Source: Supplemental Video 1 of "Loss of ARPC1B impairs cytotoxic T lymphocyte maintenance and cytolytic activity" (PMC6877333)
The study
The authors ask what the Arp2/3 complex, which nucleates branched actin filaments, does in CD8 cytotoxic T lymphocytes (CTLs). They use mouse OT-I CTLs, which all recognise the same ovalbumin peptide, with an Arp2/3 inhibitor (CK666) or its inactive control compound (CK689), and also human CTLs from patients lacking the ARPC1B subunit.

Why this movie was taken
It is the control (CK689) half of a pair comparing live CTLs with and without Arp2/3 inhibition. The OT-I CTLs express EGFP-Lifeact (green, filamentous actin) and PACT-mRFP (red, centrosome). The targets are mouse EL4 cells loaded with ovalbumin peptide and expressing Farnesyl-5-TagBFP2 (blue), plated on ICAM-1-coated glass. Single panel; spinning-disk confocal projections. The legend gives 10 s between frames for 10 min, played at 50x (the methods say 12 s). No clock or scale bar is visible in the frames seen.

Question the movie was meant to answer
In a control CTL, how are actin and the centrosome arranged before and during an encounter with a target cell, and do they change over time?

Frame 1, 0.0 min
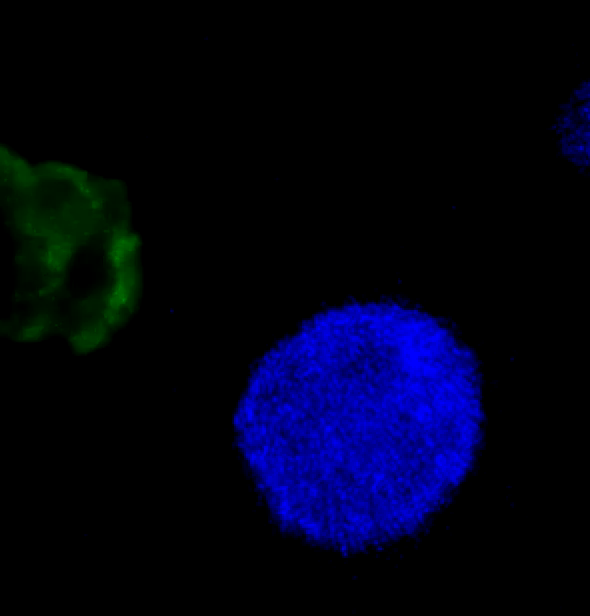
A cytotoxic T cell (CTL) is still searching: it has not touched its target, and the two cells are separated by a clear gap. CTLs crawl on ICAM-1 through the integrin LFA-1, pushing the membrane forward with actin. Arp2/3 nucleates the branched networks that typically build such sheet-like protrusions. When the OT-I receptor recognises ovalbumin peptide on an EL4 cell, other work shows that actin first fills the contact and then clears from its centre, while the centrosome moves up to the membrane and brings lytic granules to the secretion site. This control cell, given inactive CK689, should show that sequence with Arp2/3 working, as the reference for CK666.

For now the CTL is spread and irregular, and Lifeact reports F-actin concentrated in its ruffled cortex, strongest along the margin on the target's side. That is probably a leading edge, though one frame cannot show direction, and part of the cell lies out of view. The Lifeact-poor area behind this margin could be nucleus or a thin region between folds. No PACT signal is discernible, so the centrosome's starting position is unknown. The EL4 target is rounded, its farnesylated membrane marker showing no indentation or synapse; a denser internal patch is probably endomembrane.

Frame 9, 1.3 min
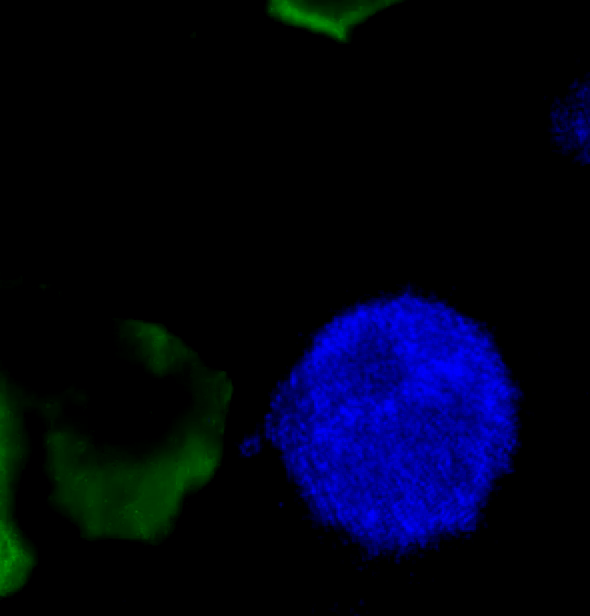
The CTL is crawling and repeatedly remodelling its front, and has come close to the EL4 cell without a visible synapse. It first slides alongside the target at a distance, then after about 0.8 min swings toward it, leaving only a narrow gap. That weakens my earlier guess that the target-side margin was the leading edge. Lifeact-rich lobes and folds are replaced within tens of seconds, as expected if Arp2/3-nucleated networks assemble and disassemble quickly. F-actin now lies mostly in a broad sheet and along the target-facing side, around a Lifeact-poor area, probably the nucleus-containing body. It is not concentrated as a contact patch, so nothing yet indicates receptor triggering.

The EL4 cell bulges slightly toward the CTL, with a small membrane fragment or process beside it. This piece appears before the CTL draws near, so it is probably spontaneous blebbing, not killing. Two other CTLs enter, one with a sharp F-actin-rich edge. The centrosome remains undetectable.

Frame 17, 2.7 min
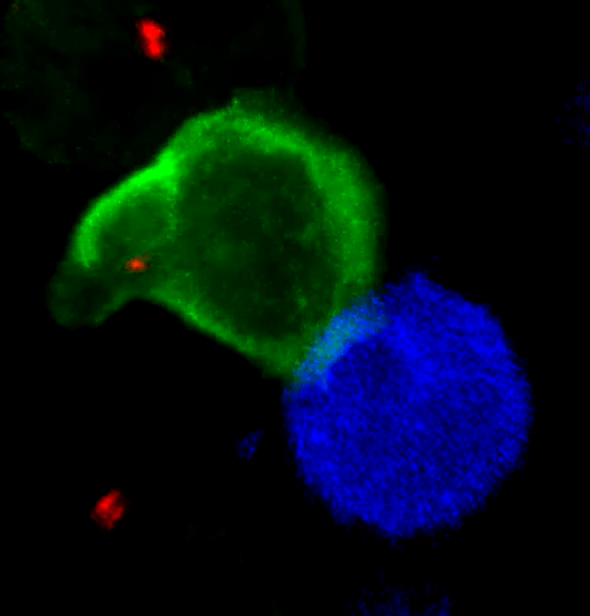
A different CTL from the one I was following has met the target. The first CTL crawls past the EL4 cell and out of view without forming a synapse, so its earlier swing toward the target was not engagement. A brighter CTL, previously at the edge of view, advances behind a broad F-actin-rich lamella. It reaches the target at about 2.5 min and overlaps its margin by 2.7 min.

This CTL is still organised as a migrating cell: Lifeact outlines a wide front, probably Arp2/3-branched actin, while the body narrows to a tail-like uropod. PACT now shows its centrosome at the rear, behind the Lifeact-poor body (probably the nucleus) and far from the target, so polarisation to the synapse has not begun. F-actin at the contact is no stronger than along the rest of the front, so it may simply be the lamella overlapping the target in projection.

The separate PACT spot below probably belongs to the departing CTL, trailing its front; another marks a dim CTL arriving above.

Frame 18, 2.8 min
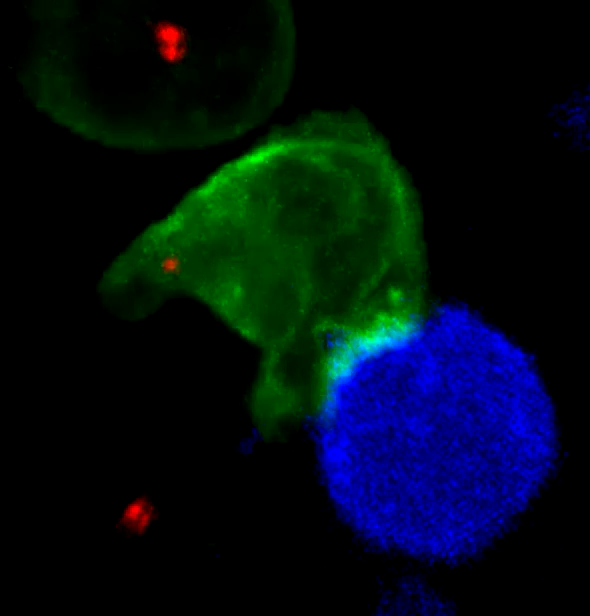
The CTL now appears to be responding to its target: within one frame interval, F-actin has gathered at the contact. Lifeact there is now brighter than along most of the front, whereas at 2.7 min it was no stronger. This makes simple lamella overlap less likely and fits local Arp2/3-driven branching downstream of receptor and LFA-1 signalling, although Lifeact cannot identify the nucleator. Actin fills the interface as a band, with no cleared centre yet.

The CTL also pushes out a new lobe along the target's flank, probably widening its grip, while its broad lamella thins and breaks into folds. The EL4 cell's margin is flattened against the CTL, and the whole cell is displaced away by about a seventh of its diameter in 10 s, continuing a smaller shift in the previous interval. The advancing CTL is the likely pusher. The membrane fragment that sat beside the target before contact stays in place as the target moves off, so it is separate from the cell body rather than a process pinched at this contact.

The centrosome has moved forward only with the cell body and remains by the uropod, so actin accumulation precedes any centrosome polarisation. The dim CTL above is rounded and keeps clear of the target.

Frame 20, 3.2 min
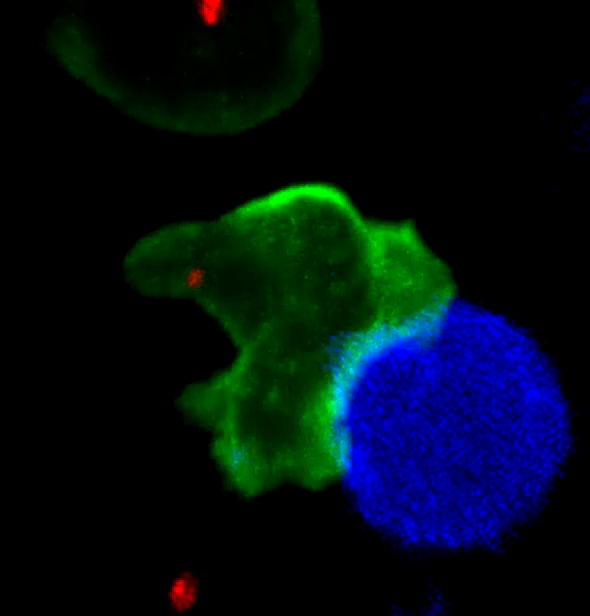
The CTL is switching from crawling to spreading over its target. It extends F-actin-rich lobes along both sides of the contact, so that the interface lengthens from about 70° to nearly 120° of the EL4 cell's outline in 20 s and begins to cup it. Cell body follows into the lower lobe, while the old lamella withdraws from the far side, leaving a dense Lifeact arc. That arc is probably collapsed lamellar actin or contractile cortex. Protrusion is not wholly confined to the target: a small lobe also points away.

Lifeact in the middle of the contact is only about a tenth dimmer than at 2.8 min and is not weaker than at the ends of the interface. The same burst of actin is therefore being extended along a longer contact, with no sign yet of a cleared centre or of outward redistribution. The oblique view and overlapping target membrane would hide a small clearing.

The centrosome stays at the base of the uropod and advances only modestly with the body, so spreading precedes any clear polarisation. The lower lobe has grown over the membrane fragment left beside the target, and projection cannot tell overlap from uptake.

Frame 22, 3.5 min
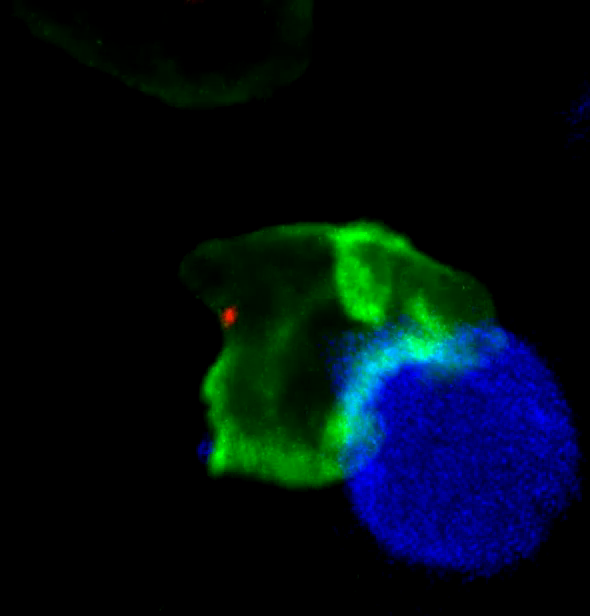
The CTL is tightening onto its target, gathering in its rear while its front keeps growing around the EL4 cell. The uropod shortens, the lobe that pointed away is drawn in, and the dense far-side arc dims. This is probably actomyosin contraction with loss of old front actin, though myosin is unlabelled. Toward the target, the upper lobe extends along its flank, and a small rounded protrusion overlaps the target at the lower end of the contact.

Lifeact has local peaks near the two ends of the interface and a shallow dip between them, with a Lifeact-poor zone just behind. Averaged along the contact, however, the middle is about as bright as the outer parts and has not lost the actin it gained on arrival. The CTL is still filling its contact rather than clearing it, and the poor zone behind may simply be cell body.

The centrosome has moved about a quarter closer to the contact, but it still sits at the rear margin as the uropod shrinks around it. Body retraction could therefore explain the advance, without active docking. The target-membrane fragment now projects beyond the CTL's edge, favouring surface overlap over uptake.

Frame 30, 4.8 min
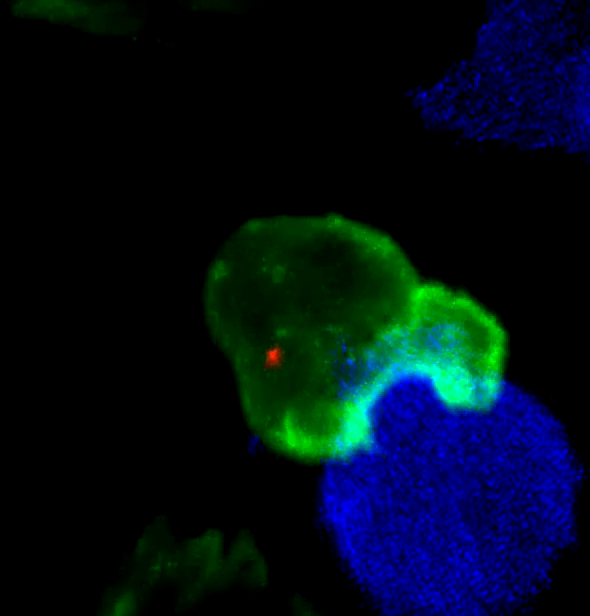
The CTL first wraps its target, then pulls its embrace back while rounding up. Until about 4.3 min, two F-actin-edged lobes spread over the EL4 cell and almost meet around a Lifeact-poor patch. By 4.7 min they have shortened and brightened, probably as their actin compacts, leaving a notch filled by target. The patch opens into that notch, so it was probably uncovered target between lobes rather than a clearing inside the synapse. Lifeact still spans the interface, strongest at its ends, and a cleared synapse centre remains unproven.

The centrosome has begun to move independently of the rear cortex. The uropod is gone, and between 4.2 and 4.5 min PACT advances into the cell while the margin behind it stays put, so rear retraction alone no longer explains its progress. It then gains no more ground: by 4.8 min the rounding body has expanded behind it, which makes it look more central. Microtubule pulling from the synapse is plausible, but the centrosome is not docked. A rounded Lifeact-poor area, probably the nucleus, lies to one side, perhaps leaving its path clear.

The target shows no blebbing or collapse, so there is no visible sign of killing.

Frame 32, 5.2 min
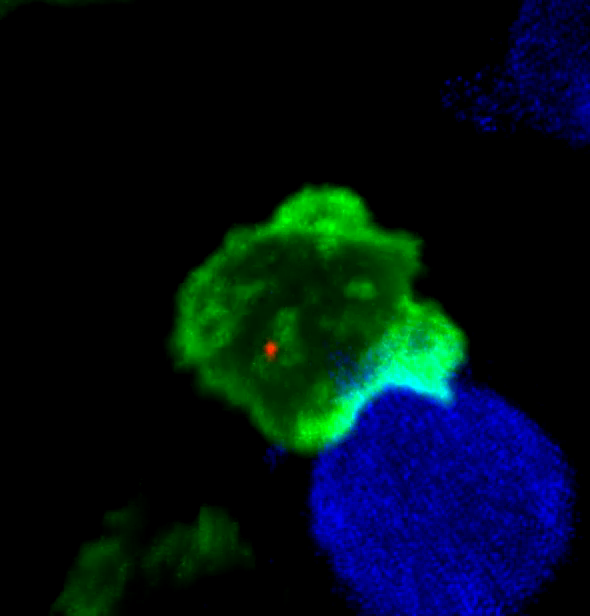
The CTL has reopened protrusion on the side away from its target while still gripping the EL4 cell, so the rounding at 4.8 min was only a pause. Its smooth far cortex breaks into ruffles by 5.0 min. By 5.2 min it carries a broad F-actin-rich lobe and a wide rim of folds. Such fast sheet-like growth fits Arp2/3-branched actin, perhaps spreading on ICAM-1, and shows that protrusion is not yet restricted to the synapse.

At the contact, the flanking lobe shortens further and its actin condenses into a dense wedge, while the target's bulge between the lobes flattens, probably as their squeeze relaxes. Lifeact still spans the interface, with no cleared centre.

The centrosome has paused, barely changing its distance from the contact. It looks more central mainly because new lamella grows behind it. Lifeact patches near it could be centrosomal actin, but similar patches elsewhere make surface ruffles seen in projection more likely. The target remains rounded and intact.

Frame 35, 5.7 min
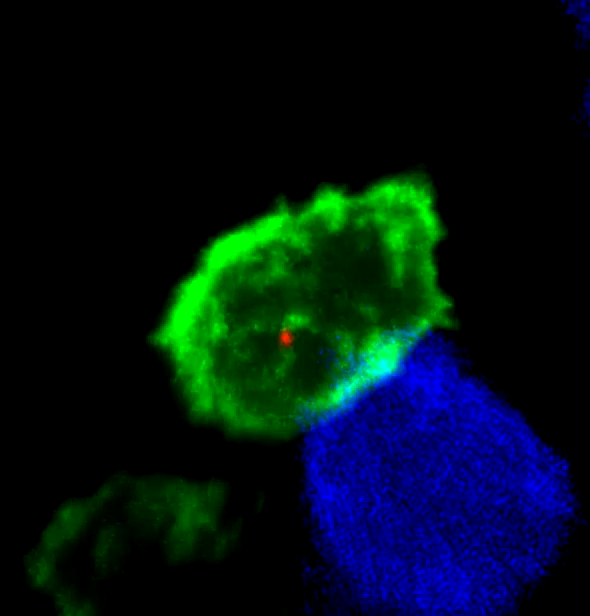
The CTL is flattening its synapse and moving its actin balance away from it. The dense flanking wedge shrinks steadily through 5.5 min, and by 5.7 min the scalloped interface is nearly straight. Lifeact there is now a thinner band that fades toward its lower end. This fits net loss of contact actin after the initial burst, but the band is still strong mid-contact, so there is no ring with a cleared centre. Meanwhile F-actin intensifies along the far cortex, and the lobe there broadens into an angular, ruffled edge, so protrusion still competes with the synapse.

The centrosome edges closer to the contact but remains undocked. Part of that gain comes from the target margin advancing into space the wedge vacated. Lifeact patches near PACT keep changing position, which favours passing ruffles over a stable centrosomal actin pool.

The EL4 cell turns from round to angular, with a shoulder drawn toward the CTL. Adhesive traction is a likely cause, and without blebs or collapse this is not evidence of killing.

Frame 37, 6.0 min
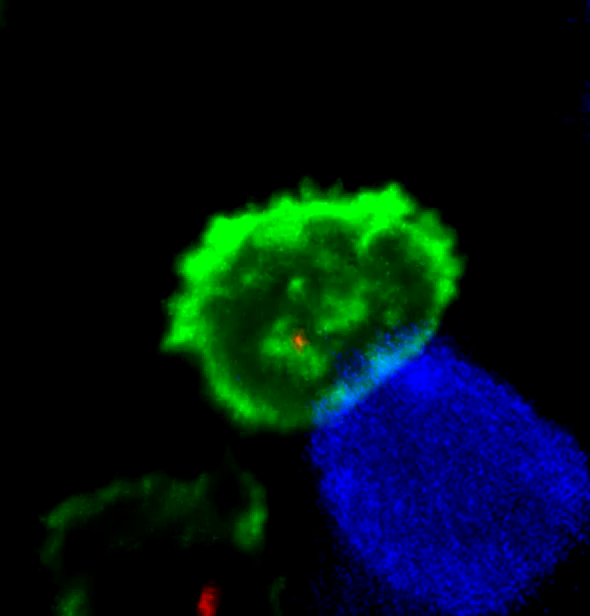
The CTL is now losing F-actin from its synapse. Over two frames, Lifeact in the contact band falls by almost half while the interface stays straight and attached, so this is not detachment. Actin disassembly, reduced nucleation, or outward flow could explain it. A little signal remains at the lower end and a thin cortex at the upper end. This is the clearest actin depletion so far, though the oblique, overlapping contact still shows no definite ring.

The opposite cortex thickens and brightens into a continuous, spiky, ruffled arc, while the angular lobe nearer the target rounds up. Actin is thus strongly biased away from the synapse, perhaps through recycled monomer.

As contact actin falls, the centrosome closes about a fifth of its remaining distance to the target, mostly by its own movement because the interface barely shifts. It is still undocked, so depletion accompanies its approach and precedes docking here. Lifeact now surrounds PACT, reopening centrosomal actin as a possibility, but a similar patch nearby keeps overlying ruffles plausible.

The target remains intact. A neighbouring dim CTL, its PACT entering view, extends an F-actin-rich lobe toward it without touching.

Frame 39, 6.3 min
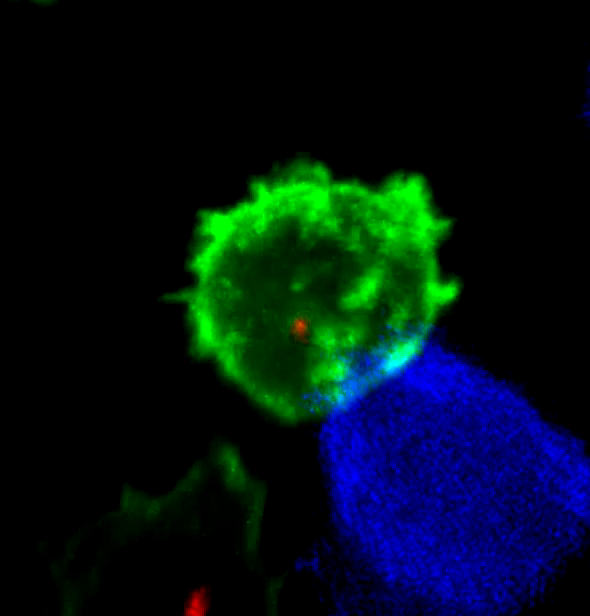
The CTL is rounding up and rebuilding F-actin at its synapse, so the depletion at 6.0 min was partial and reversible. Lifeact at the contact stays weak through 6.2 min. By 6.3 min it is bright at the upper end, with a second patch just behind the lower end and a dimmer stretch between them. This could be the two sides of an actin ring seen obliquely, or a fresh burst of receptor-driven polymerisation; one frame cannot separate them.

Away from the target, the cell's flank draws in and the continuous actin arc thins into separate spikes and blunt lobes. Contraction with turnover of old ruffles would explain this, and may free actin for the contact.

The centrosome gains no ground and is still undocked. The Lifeact that surrounded PACT now lies mostly between it and the synapse, which weakens the case for centrosomal actin.

The target remains intact. The neighbouring CTL narrows its lobe to a point, still without contact.

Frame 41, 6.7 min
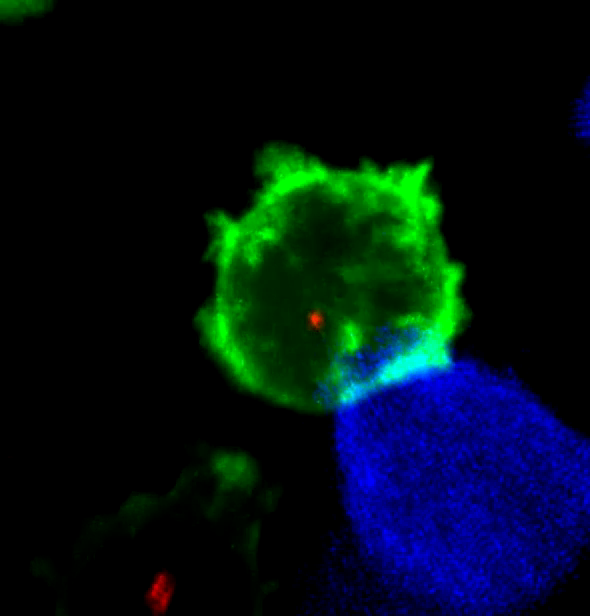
The CTL is consolidating its rebuilt contact actin into what looks increasingly like a ring. Lifeact spreads from the upper end along the interface until, by 6.7 min, a bright band spans most of it. Behind the band, a shrinking patch at the lower side and a new thin arc at the upper side border a Lifeact-poor zone overlain by target membrane signal. That is how an actin-cleared synapse would look when tilted, and it favours the ring reading over a simple fresh burst. Overlapping target membrane could give a similar pattern, so clearance is likely but unproven.

Elsewhere the CTL loses the Lifeact patches over its body, and its far cortex thins to a rim with a few discrete ruffles. Old protrusions are probably turning over as the cell rounds and commits to this target.

The centrosome shifts with the cell body, gaining little or nothing on the contact, so probable clearing precedes docking. The target stays intact. The neighbouring CTL blunts its lobe and its centrosome moves away from the target, so it is not engaging.

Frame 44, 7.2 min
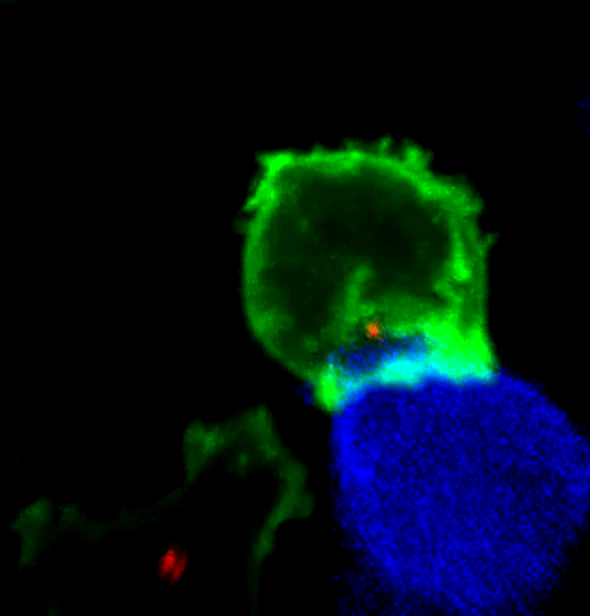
The CTL is now polarising its centrosome to the synapse. PACT holds its distance through 6.8 min, then by 7.0 min jumps toward the contact, moving farther than the cell body and nearly halving its separation in one 10 s interval, and reaches the edge of the Lifeact-poor zone overlain by target membrane. It closes in further by 7.2 min. A fast move after a minute of stalling fits microtubule capture and pulling, probably by dynein, though neither is labelled; in other T cells, synaptic actin clearance is needed for dynein to accumulate and reorient the centrosome (PMC6608937). The centrosome is close to docking, but membrane contact cannot be resolved in projection.

The contact also widens, and F-actin thickens at both ends, with a band in front of the poor zone and a fainter arc behind. This strengthens the tilted-ring reading and the order of probable clearing before centrosome arrival. A Lifeact strand runs from near PACT into the body; it could be a fold or centrosomal actin.

Elsewhere the cortex thins to a rim with short spikes, so the cell is now organised around this target, which remains intact. The neighbouring CTL extends a broader F-actin edge closer to the target without touching, so I dismissed its approach too early.

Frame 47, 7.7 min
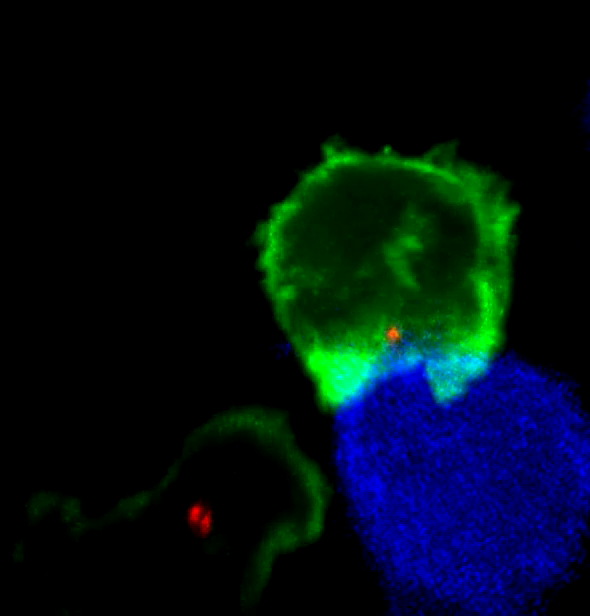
The CTL now shows its clearest actin-cleared synapse, with the centrosome poised behind the gap. At 7.3 min F-actin almost encircles the Lifeact-poor zone. By 7.5 min the mid-contact band has broken up, leaving dense Lifeact at the two flanks and little between them, still so at 7.7 min. This strongly supports the ring reading, now probably seen more side-on, though some loss of mid-contact actin could also contribute.

The flanks grip while the middle yields: the upper one pushes a wedge over the EL4 cell, and target membrane bulges into the gap toward PACT. The centrosome's separation from the target halves again by 7.5 min and then holds. PACT mostly shifts sideways with the cell body, and its own small advance and the target's bulge contribute about equally to the approach. Docking is plausible, but unresolved in projection.

The Lifeact strand moves away from PACT into the body, so it was more likely a surface fold than centrosomal actin. The neighbouring CTL smooths its front almost to the target as its centrosome advances; its PACT resolves into two spots, probably centrioles. The target remains intact.

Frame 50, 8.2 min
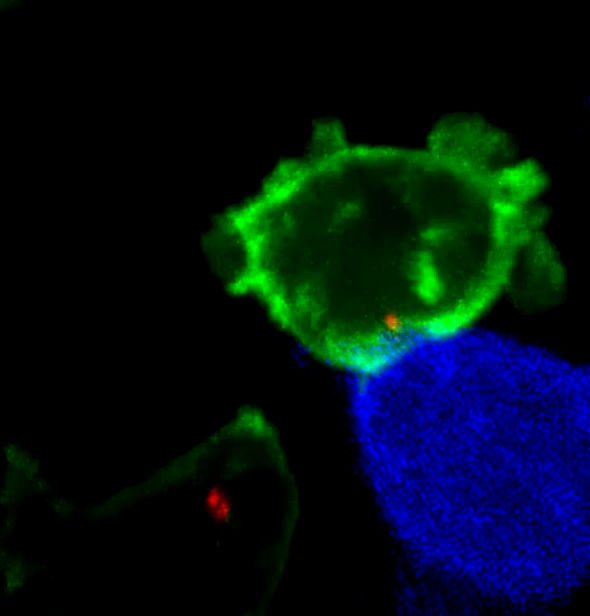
The CTL is relaxing its grip on the target but keeping its centrosome at the synapse. Its flanks lose most of their dense F-actin: the wedge over the EL4 cell shrinks through 7.8 min and is gone by 8.2 min. The contact narrows and flattens, and a thin Lifeact strand along the target's edge is probably a retraction fibre. F-actin still lies on both sides of a dimmer gap, so the cleared centre persists, though less sharply.

PACT stays beside that gap and moves back with the retreating contact while the far cortex hardly shifts. Such coupling strengthens the case for docking, though membrane contact and granule release are not visible.

Away from the target, broad lobes erupt within about 20 s. Their Lifeact filling suggests renewed Arp2/3-type protrusion, although the dimmest could be blebs. The body strand brightens but stays separate from PACT, again favouring a fold.

The neighbouring CTL withdraws its front without a synapse, and the target shows no visible sign of death.

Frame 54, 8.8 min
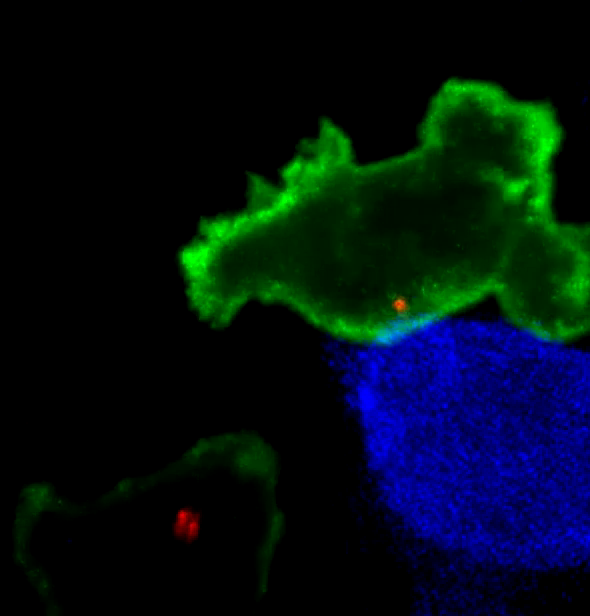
The CTL is spreading again while its centrosome stays at the synapse. Lobes that were evenly Lifeact-filled at 8.2 min enlarge and become F-actin-rimmed with dark interiors. Old cortex still separates them from the body at 8.7 min, but by 8.8 min it has largely broken down, so cytoplasm probably flows in. Bleb expansion with cortex rebuilding could look similar, but the early Lifeact filling and steady growth favour Arp2/3-type lamellae. One lobe reaches along the EL4 cell's flank and overlaps its margin beyond a gap, possibly starting a second contact, while the opposite end elongates away.

At the original contact, F-actin keeps thinning and the dense flank fades. The dim centre now differs less from its edges, so the ring is less distinct. PACT keeps its close distance to the interface as both shift slightly, supporting stable polarisation, though docking remains unresolved.

The body strand disappears by 8.5 min, as expected for a transient fold. The neighbouring CTL's centrosome retreats, and the target remains intact.

